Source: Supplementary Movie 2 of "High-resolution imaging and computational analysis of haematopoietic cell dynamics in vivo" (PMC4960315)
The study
The authors film blood-forming cells inside the bone marrow of the skull (calvarium) of living, anaesthetised mice by confocal microscopy, and use tracking software to measure where the cells are relative to blood vessels and bone surface, and for how long.

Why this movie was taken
It is part of the basic demonstration of the imaging method. Lineage-negative (Lin-) haematopoietic progenitors from actin-GFP donor mice (green) were injected into the bloodstream of a recipient mouse expressing dsRed ubiquitously (red), which backlights the marrow tissue. Lin- recipients were imaged 1 to 12 h after transfer. No separate vessel or bone marker is described for this movie. Single panel; the clock at top right runs from 00:00:00.000 to 00:05:41.880 (h:min:s). The methods give about 5 or 10 s per scan; the exact interval here is not stated. Scale bar 80 µm. The caption mentions an arrow marking a cell; none is visible in the first and last frames.

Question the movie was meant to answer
Can individual transplanted progenitors be followed over minutes in living marrow, and do they change position relative to the surrounding tissue, and how?

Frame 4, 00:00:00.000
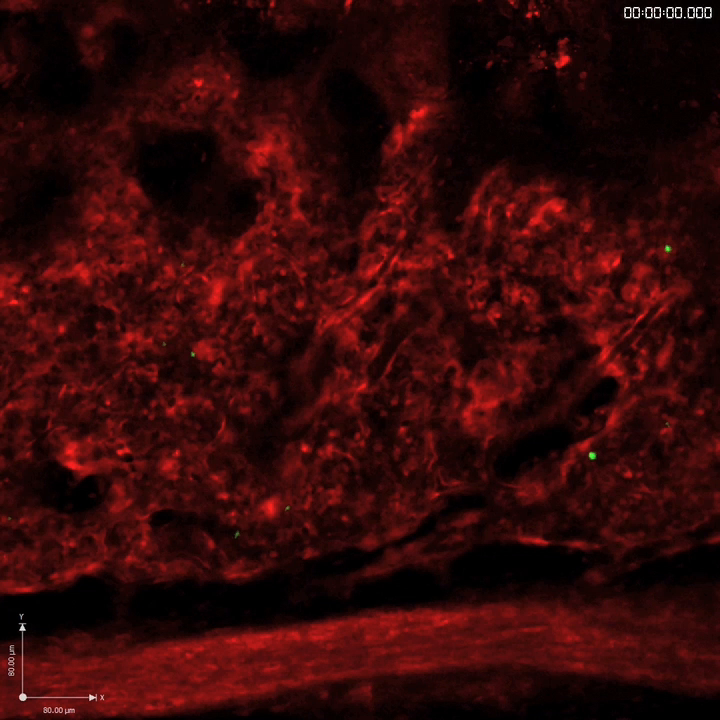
The calvarial marrow is a soft, blood-forming tissue packed between bone surfaces and threaded by thin-walled sinusoids. Transplanted progenitors reach it through the blood; in other homing studies they arrest on sinusoidal endothelium through selectins, VCAM-1 and CXCL12-CXCR4 signalling, then cross the wall and settle or migrate near stromal and endothelial cells. Here the donor Lin- cells carry actin-GFP, while host cells express dsRed, so the recipient's own tissue supplies the landmarks. The experiment asks whether, hours after injection, a progenitor stays put, crawls through the tissue or is carried off by blood.

At time zero donor cells are sparse. One compact, rounded GFP-positive cell, roughly 8 µm across, lies in host tissue beside an elongated dsRed-poor space lined by brighter host strands; a second, smaller-looking one lies farther up the same side of the marrow. The roundness shows no obvious leading edge or tail, but one frame cannot reveal whether the cell is moving. The dsRed-poor spaces could be vessel lumens, bone or fat, so I cannot say whether the cell is inside or outside a vessel. The fibrous band bordering the marrow is probably connective tissue, perhaps of a suture. The faint GFP-channel specks are too small to be whole cells in focus and may be debris, autofluorescence or cells mostly out of plane.

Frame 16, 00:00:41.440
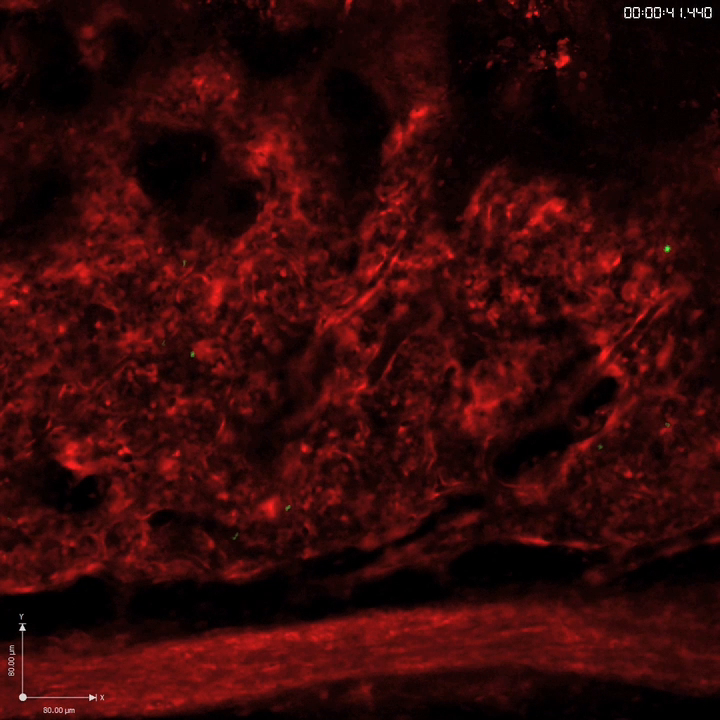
The marked progenitor is on the move, slipping out of the imaged plane as it travels beside the dsRed-bright strand that lines the elongated space. Over about 30 s it shifts roughly 13 µm, more than its own diameter, nearly parallel to that strand. Most of the shift and dimming come in the first 20 s, then only a faint remnant stays almost still. The other donor cell keeps its position and brightness, and the host tissue stays aligned, so tissue drift, general refocusing and bleaching are unlikely; the cell has probably moved deeper or shallower.

An in-plane speed of about 25 µm/min is far below that of a cell carried freely in blood, yet faster than most marrow progenitor crawling reported elsewhere. Integrin-dependent crawling along endothelium, slow displacement by flow or amoeboid migration through the tissue could each explain it. Without a vessel marker I cannot choose between them or call this a wall crossing.

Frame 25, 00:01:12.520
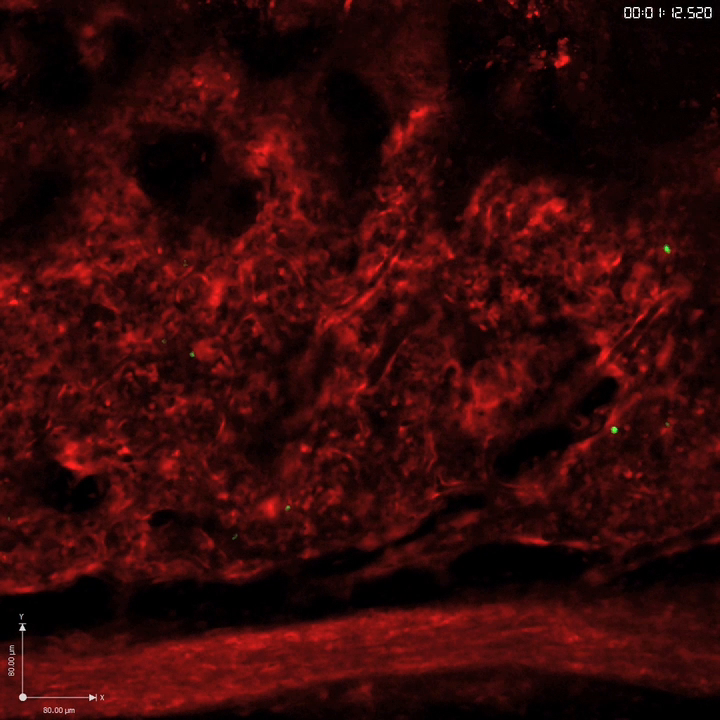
A donor progenitor is now back in focus beside the same host strand, and its arrival is too quick for ordinary crawling. The faint GFP remnant fades and edges only a few µm along the strand until about 1:02. By the next scan it has gone, and a round, whole-cell-sized GFP signal sits about 20 µm farther along. The host tissue and the other donor cell keep their positions, so a shift of the tissue or focal plane is unlikely.

If this is the same cell, it covered that distance in roughly 10 s, about 2 µm/s. Leukocytes crawl at about 0.1–0.3 µm/s in other tissues, so detachment followed by rolling or flow-assisted movement along a vessel wall is probably a better fit, with selectin or integrin bonds catching it again. Equally, a second progenitor may have just arrived, from blood or from another depth.

Host cells share this dim corridor beside the strand: a compact, dsRed-bright cell rests in it just beyond the progenitor through most of the interval, while another shows up farther on for a single scan. That traffic makes a small vessel here more plausible. Whether this progenitor has arrested or is only passing is still open.

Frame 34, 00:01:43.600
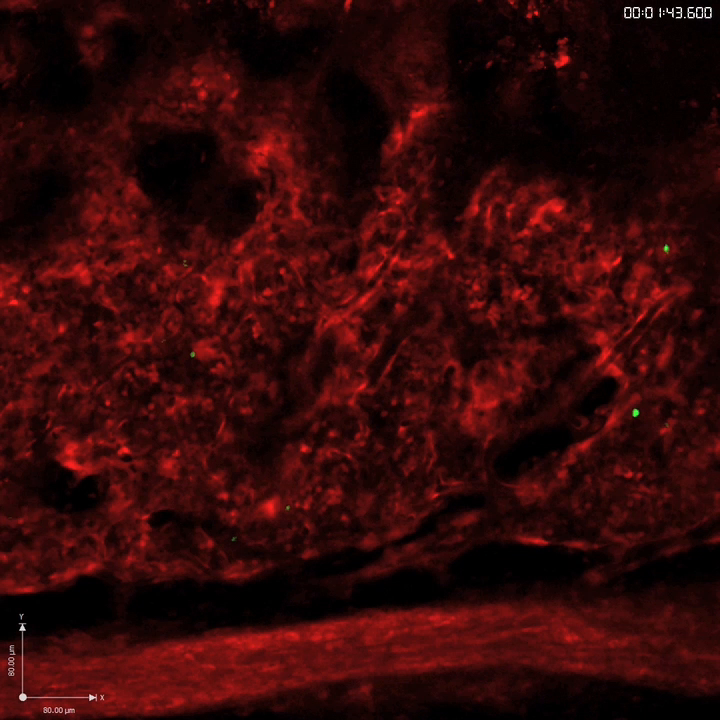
The progenitor that reappeared has not arrested: it keeps moving beside the host strand, covering about 30 µm in 31 s. It advances roughly 13, 6 and then 11 µm between successive scans, an average near 1 µm/s with a slower middle stretch. It stays round, bright and in focus, while the second donor cell and the host tissue hold their places, so this is real cell movement.

The corridor it follows is carrying other cells too. The progenitor passes a dsRed-bright host cell almost in contact, and that cell ends a few µm farther back, while another host cell appears ahead for one scan and is gone by the next. Such quick comings and goings, with the surrounding tissue unchanged, make a perfused small vessel beside the strand likely, although no wall is labelled.

The steady heading and lack of a visible leading edge then fit adhesive, flow-assisted movement better than amoeboid crawling. Yet 1 µm/s is far below both blood flow in calvarial sinusoids, about 0.2 mm/s (PMC7156750), and the 5–60 µm/s of rolling leukocytes in mesenteric vessels (PMC3919751), so the cell is strongly restrained, perhaps rolling in short bursts between catches. This continuous track roughly extends the earlier route, so one cell probably made the whole journey, though the gap prevents proof.

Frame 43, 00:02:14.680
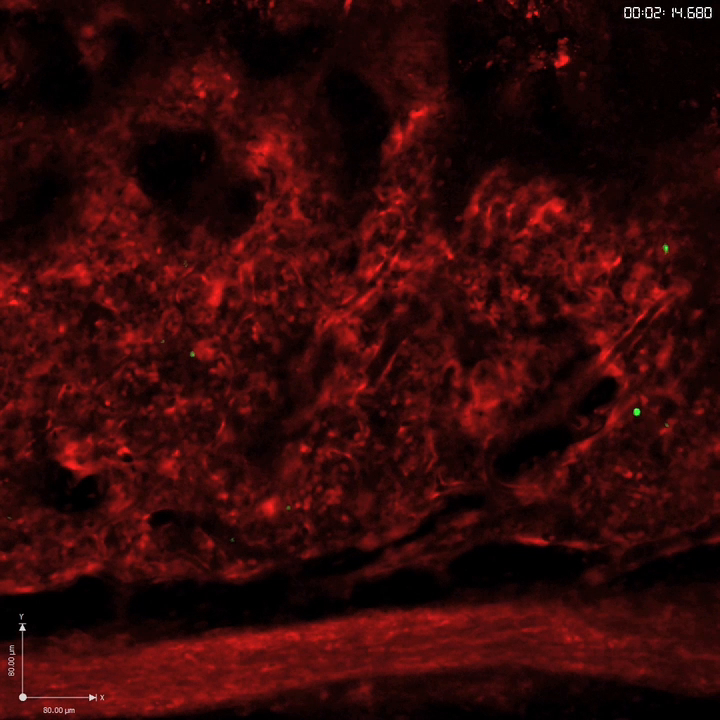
The progenitor has now stopped beside the host strand: after averaging about 1 µm/s, it shifts only about 2 µm in 31 s. It stays bright, compact and in focus, so it has neither left the plane nor visibly spread or put out a protrusion. The second donor cell also holds its place, though its outline has lengthened slightly.

Host cells are still moving through the same corridor. One dsRed-bright cell appears behind the progenitor for a single scan, and by the end of the interval another has arrived just ahead of it, about 16 µm away centre to centre. A general standstill of flow is therefore a weaker explanation for the halt.

An abrupt stop after fast travel fits rolling or flow-assisted movement that ends in firm adhesion. In other homing studies, CXCL12 signalling through CXCR4 activates the integrin VLA-4, which then grips endothelial VCAM-1 and resists flow. That probably happens here, but lodging in a narrow vessel or a pause in fast migration would look the same. Half a minute is too short to call this lasting arrest, and the cell's round shape gives no sign that it has begun crossing a wall.

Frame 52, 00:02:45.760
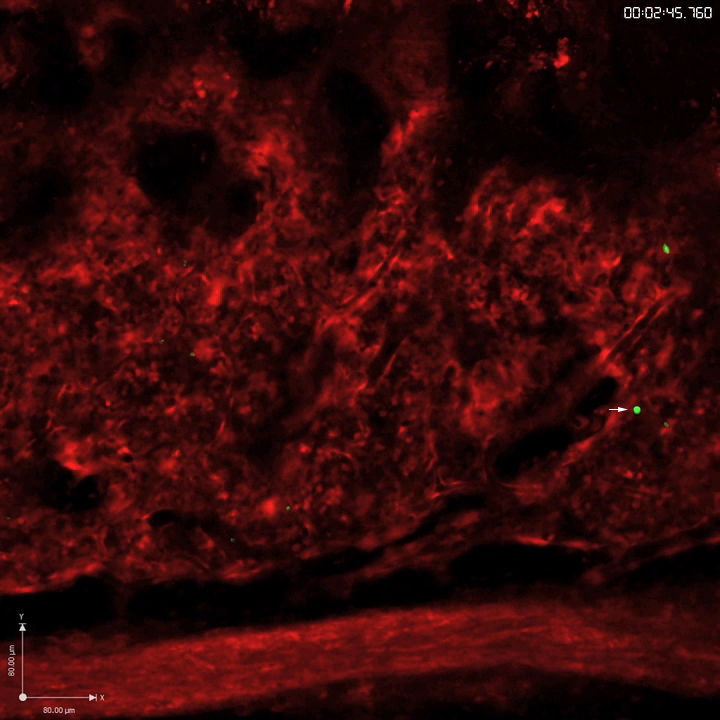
The progenitor remains held beside the host strand, so its halt now spans about a minute. It shifted only 2–3 µm in this interval, no more than about 4 µm since it stopped, which is under 0.1 µm/s and at least tenfold slower than its earlier travel. The movie's arrow now marks it, so the authors evidently follow this cell too.

The longer stop makes a momentary catch between rolling steps less likely and favours firm integrin-mediated adhesion, probably to endothelium, or lodging in a narrow vessel. The cell stays round and bright, with no visible spreading or protrusion. In other leukocytes, polarising and flattening usually precede crawling or wall crossing, so nothing here shows that either has begun. Yet the residual shift keeps one heading while the host tissue moves less than 0.1 µm, so it is probably very slow creep.

A dsRed-bright host signal, presumably the cell that arrived ahead, stays just beyond the progenitor and changes outline from scan to scan. The space in front is therefore probably occupied, although the progenitor stopped before that cell arrived.

The second donor cell also stays in place; it looks brighter and more elongated in the latest scan, which may only reflect a small change in focus.

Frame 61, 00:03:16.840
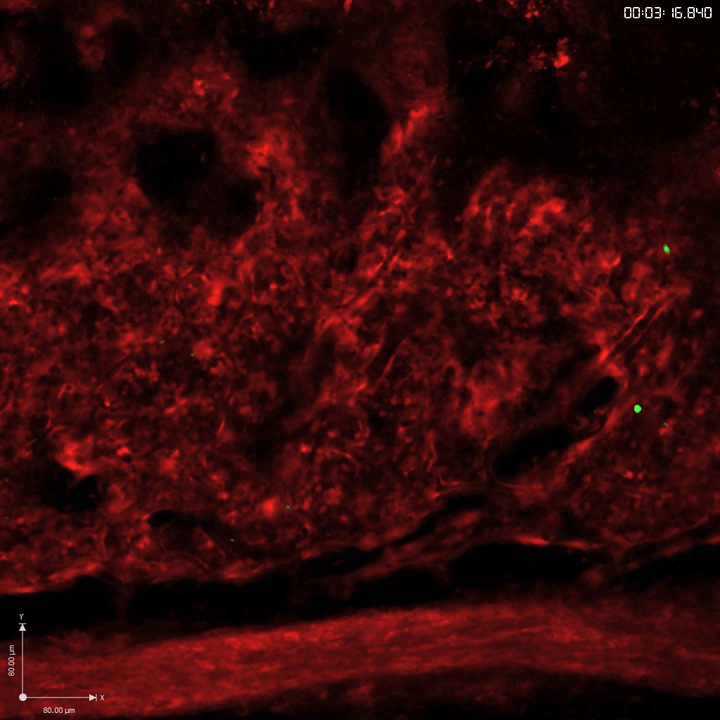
The progenitor stays nearly arrested beside the host strand, and the near-halt now spans about a minute and a half. It shifted only about 1 µm in this interval, too little to judge alone, but in the same heading as before. Since 1:54 it has gained about 4 µm, while the host tissue moved only about 0.1 µm, so a creep near 0.05 µm/s is a better reading than tissue jitter.

Something is restraining the cell steadily. Integrin adhesions that remake themselves slowly, or lodging in a narrow vessel, fit this better than rolling bonds that form and break within seconds. The host signal just ahead also persists, so a neighbour may be limiting how far the progenitor can advance. The cell is still compact and bright, with no resolvable spreading or protrusion, so any signalling that might prepare it to crawl or cross a wall has not visibly reshaped it. A small actin-rich protrusion could be missed at this resolution.

The second donor cell also stays put. It looks slightly more compact than at its recent peak, but it remains longer than at the start, so focus or a modest shape change at a fixed site could explain it.

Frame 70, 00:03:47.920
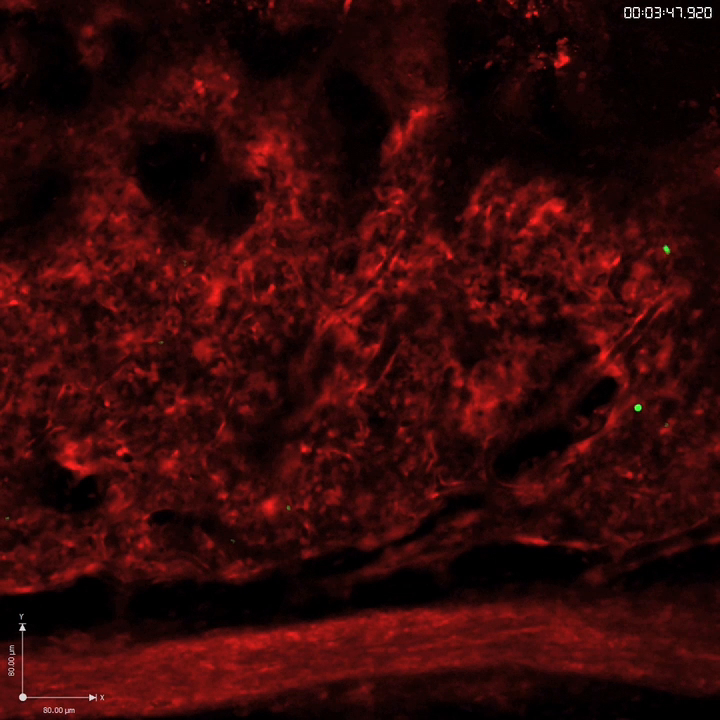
The progenitor stays nearly arrested beside the host strand, extending its hold to about two minutes. It advances only about 1 µm in this interval and remains round and bright, with no visible spreading or protrusion. The advance again follows its heading, bringing the total since 1:54 to about 5 µm with almost no tissue drift, so the cell is held with slow slippage, not fixed. Even weak flow should carry off an unattached cell, so a passing lull is a less likely explanation, although sinusoidal flow can be intermittent and is not measured here.

Integrin adhesion and lodging in a narrow vessel still fit about equally well. A lodged cell would probably be squeezed into an elongated shape, which this one does not show, but a tight fit along the optical axis would be hidden. The dsRed-bright host signal ahead is still faintly visible, now almost touching the progenitor, so crowding remains possible.

The second donor cell also holds its place and remains brighter and longer than it was at the start. That fits a small change in focus or shape at a fixed site, not the start of migration.

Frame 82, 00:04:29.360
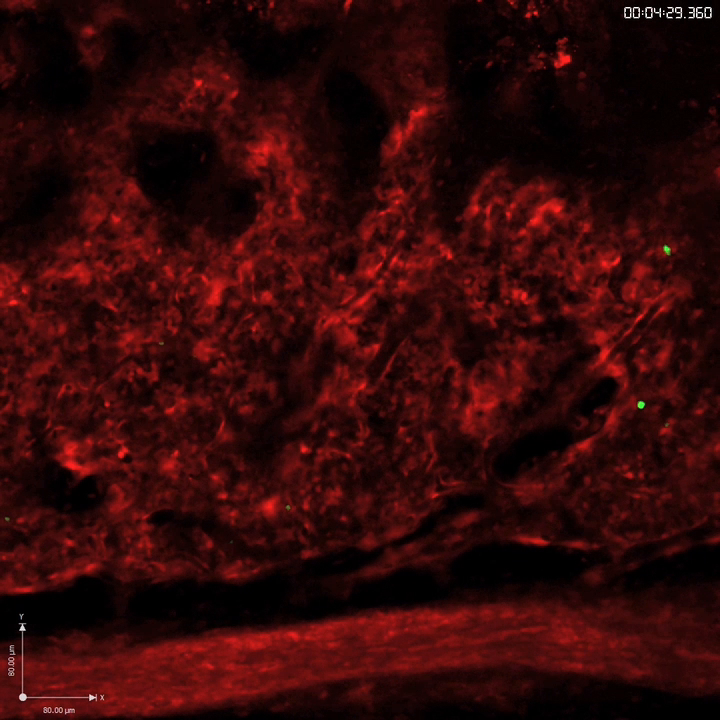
The progenitor is creeping faster, shifting roughly 5 µm in 41 s after about two minutes of much slower slippage. The move builds gradually, mostly in the second half of the interval: the cell first edges away from the strand, then turns back along its earlier heading. The host tissue and the second donor cell stay within about 1 µm of their places, so this exceeds tissue jitter.

The host signal that had sat just ahead is no longer distinct from about 3:58, and the progenitor advances toward the spot it occupied. A neighbour clearing the way could have released it, although the host cell may simply be hidden behind the brighter donor cell.

At about 0.1 µm/s, the cell is some tenfold slower than during its earlier travel and at the low end of leukocyte crawling speeds. Integrin-dependent crawling, in which actin-driven extension forms new adhesions as old ones release, is therefore plausible. Yet it stays round, with no resolvable leading edge, so flow slowly peeling adhesive bonds or nudging a loosely lodged cell could look the same. Whatever held it was reversible, which weakens the case for permanent lodging. The second cell becomes longer still, without net travel.

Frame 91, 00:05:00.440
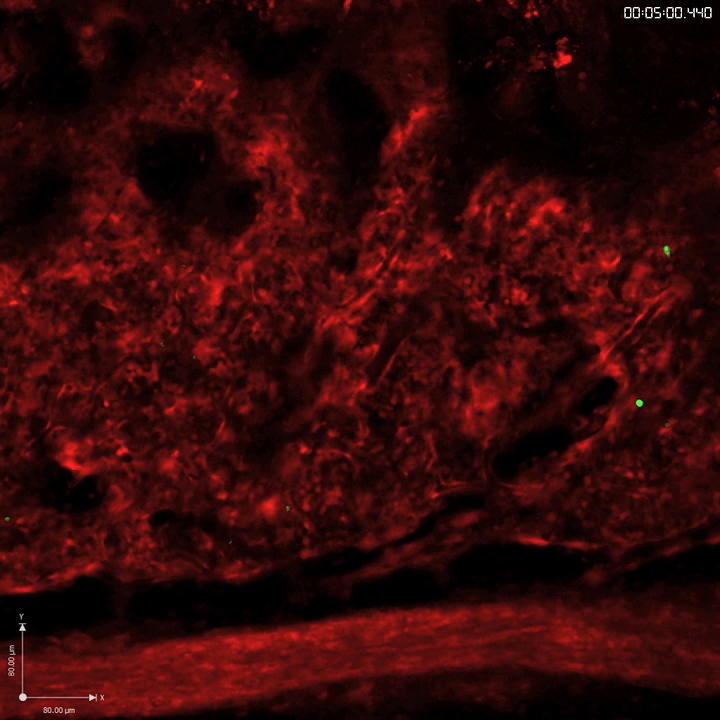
The progenitor is still held loosely beside the host strand, and its forward creep has faded. It shifts only 2–3 µm in 31 s, below 0.1 µm/s, and its heading changes: after one small step onward it bends back toward the strand. The host tissue moves far less and the second donor cell's body stays within about 1 µm, so the shift is probably real, if small.

Such a turn suggests a cell settling or pivoting on remaining contacts, not detaching and rolling away again. It remains bright and round, with no resolvable leading edge or tail, so the crawling explanation gains no support. A slow yielding of bonds under flow, or a nudge within a confined space, fits equally well, and neither wall crossing nor a return to fast travel is visible.

The second cell is now nearly twice as long as wide, about 10–11 µm, with a short extension on one side. It began the movie nearly round and has lengthened in stages, so this could be a protrusion extending from a fixed body. A change in depth could contribute, because the cell has also brightened.

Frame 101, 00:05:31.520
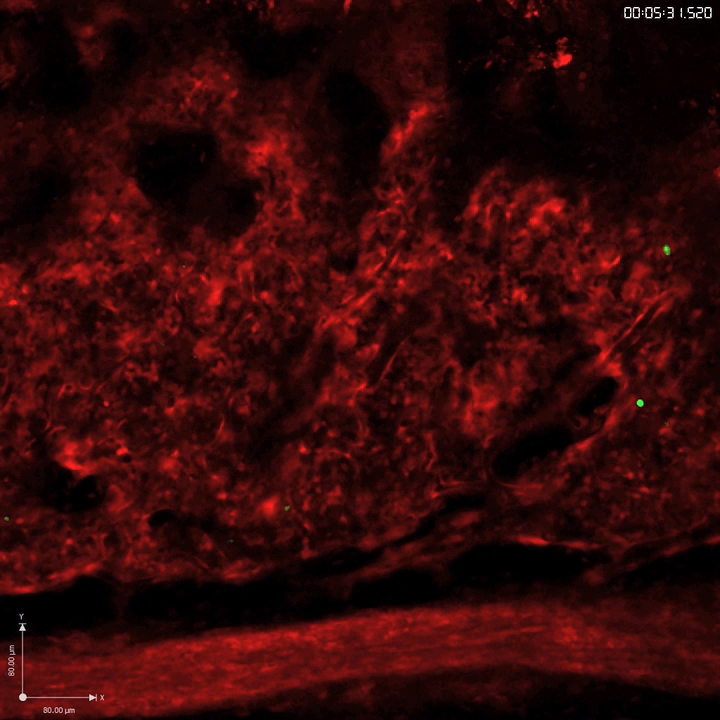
The progenitor has settled again beside the host strand: it shifts no more than about 1 µm in 31 s, close to measurement error. The slow phase that quickened a minute and a half ago carried it along a bent path of about 7 µm, but only about 5 µm net, less than one cell diameter, before it was held once more.

Slow movement between two holds fits adhesive contacts that yielded partly and then re-formed, or a loosely lodged cell nudged into a new tight spot. Sustained crawling is less likely, because the cell stays round with no resolvable leading edge, although crawling leukocytes can also pause. Since its fast travel ended over three minutes ago, it has neither detached nor visibly started to cross a wall, so it is being retained for now, loosely and reversibly. A compact dsRed-bright host cell has meanwhile appeared farther on, away from the strand, so host cells nearby are still changing place. Lasting engraftment cannot be judged on this timescale.

The second donor cell stays in place. It reached almost 12 µm long during the interval and has since shortened slightly, but it is still clearly longer than at the start. A sustained change of shape, or a slow shift in depth, fits better than a passing flicker.

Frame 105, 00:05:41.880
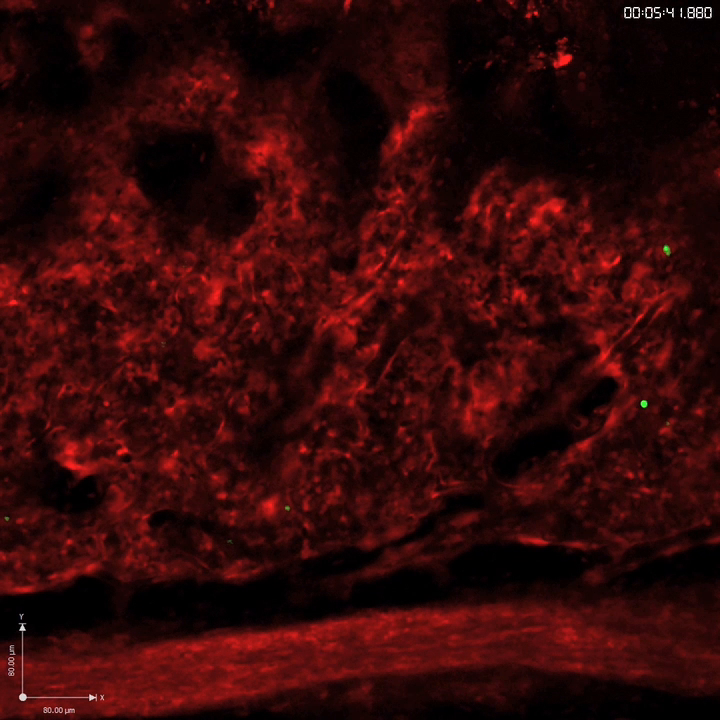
The progenitor shifts again at the very end, so its renewed hold lasted only about half a minute. It moves about 4 µm in the last 10 s, about half a cell diameter, while the second donor cell and host tissue keep their positions. That is roughly 0.4 µm/s, between its earlier creep and its fast travel. The step runs obliquely away from the host strand instead of along it, and the cell stays round and bright, with no resolvable leading edge.

The step heads roughly toward the dsRed-bright host cell still resting farther on, and earlier in the movie host cells appeared and vanished in the space between them. The progenitor may therefore be following the same small vessel where it bends or branches. Partial release of adhesive contacts under flow could do this, as could a brief amoeboid lunge. One step cannot separate them, or show whether the cell will re-arrest, detach or cross a wall. Overall, the movie shows intermittent movement with reversible holds, alongside a second progenitor that stays at one site but ends longer than it began.

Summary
Calvarial marrow is a blood-forming tissue threaded by sinusoids. Injected progenitors enter through the blood; in other homing studies, selectins and VLA-4–VCAM-1 slow and hold them on endothelium, helped by CXCL12–CXCR4 signalling. Here one round GFP-positive progenitor moved beside a dsRed-bright host strand. It largely left the plane in the first 40 s, and a whole-cell-sized signal reappeared about 20 µm beyond its faint remnant by 1:12, probably the same cell. From there it averaged about 1 µm/s until 1:43, then nearly stopped, slipping forward only about 5 µm (near 0.05 µm/s) until 3:48. It crept another 5 µm by 4:29, bent back toward the strand, paused from 5:00 to 5:31, and stepped about 4 µm in the last 10 s. If one cell, it travelled about 80 µm net, mostly before 1:43. A second donor cell stayed at one site but lengthened from about 6 to 10 µm. dsRed-bright host cells came and went in the same corridor, some within a single scan, so it is probably a small perfused vessel. Flow-assisted movement with reversible holding on its wall fits best, but no vessel marker confirms it. The mobile cell stayed compact, with no visible wall crossing.

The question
Partly answered. Individual progenitors can be followed: the host tissue stays aligned to a fraction of a µm from 0:00 to 5:41, so the first cell's displacement is real. Its path is continuous from 1:12 onward, with travel up to 1:43, a slowly slipping hold through 2:14–3:47, faster creep by 4:29 and a late step at 5:41. Thus one progenitor changes position intermittently along a host strand while another stays put. The loss of focus between 0:00 and 1:12 leaves the cell's identity across the gap unproven. Host-cell traffic favours a position inside a vessel, but how the cell moves (rolling, flow or crawling) cannot be settled here, and two cells cannot represent the population.

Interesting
First, the mobile progenitor switches between travel, holding and creep without visibly polarising, and host cells share its route. One host cell arrived just ahead of it at 2:14, about half a minute after it stopped; the signal there was lost at about 3:58, as the progenitor quickened toward that spot. Crowding in a narrow vessel might therefore regulate its progress alongside adhesive bonds. I am confident of the speed changes and the host-cell traffic, but only moderately of an adhesive cause and less of crowding. Intravascular dextran with fast z-stacks, plus blocking VLA-4 or CXCR4, would test them.

Second, the stationary donor cell goes from nearly round to almost twice as long as wide, in stages, without travelling. It might be extending a protrusion from a fixed site, but it also brightens, so a change in depth could contribute; confidence is low to moderate. Volumetric imaging with a membrane or F-actin reporter would separate these.

Third, some faint GFP-channel specks fade, one persists, and one in the marrow near the fibrous band shifts roughly 10 µm over the movie as it dims. They could be donor-cell fragments carried inside host phagocytes, out-of-plane cells or autofluorescence; confidence is low. Macrophage labelling, spectral imaging and recipients given no donor cells would distinguish these.

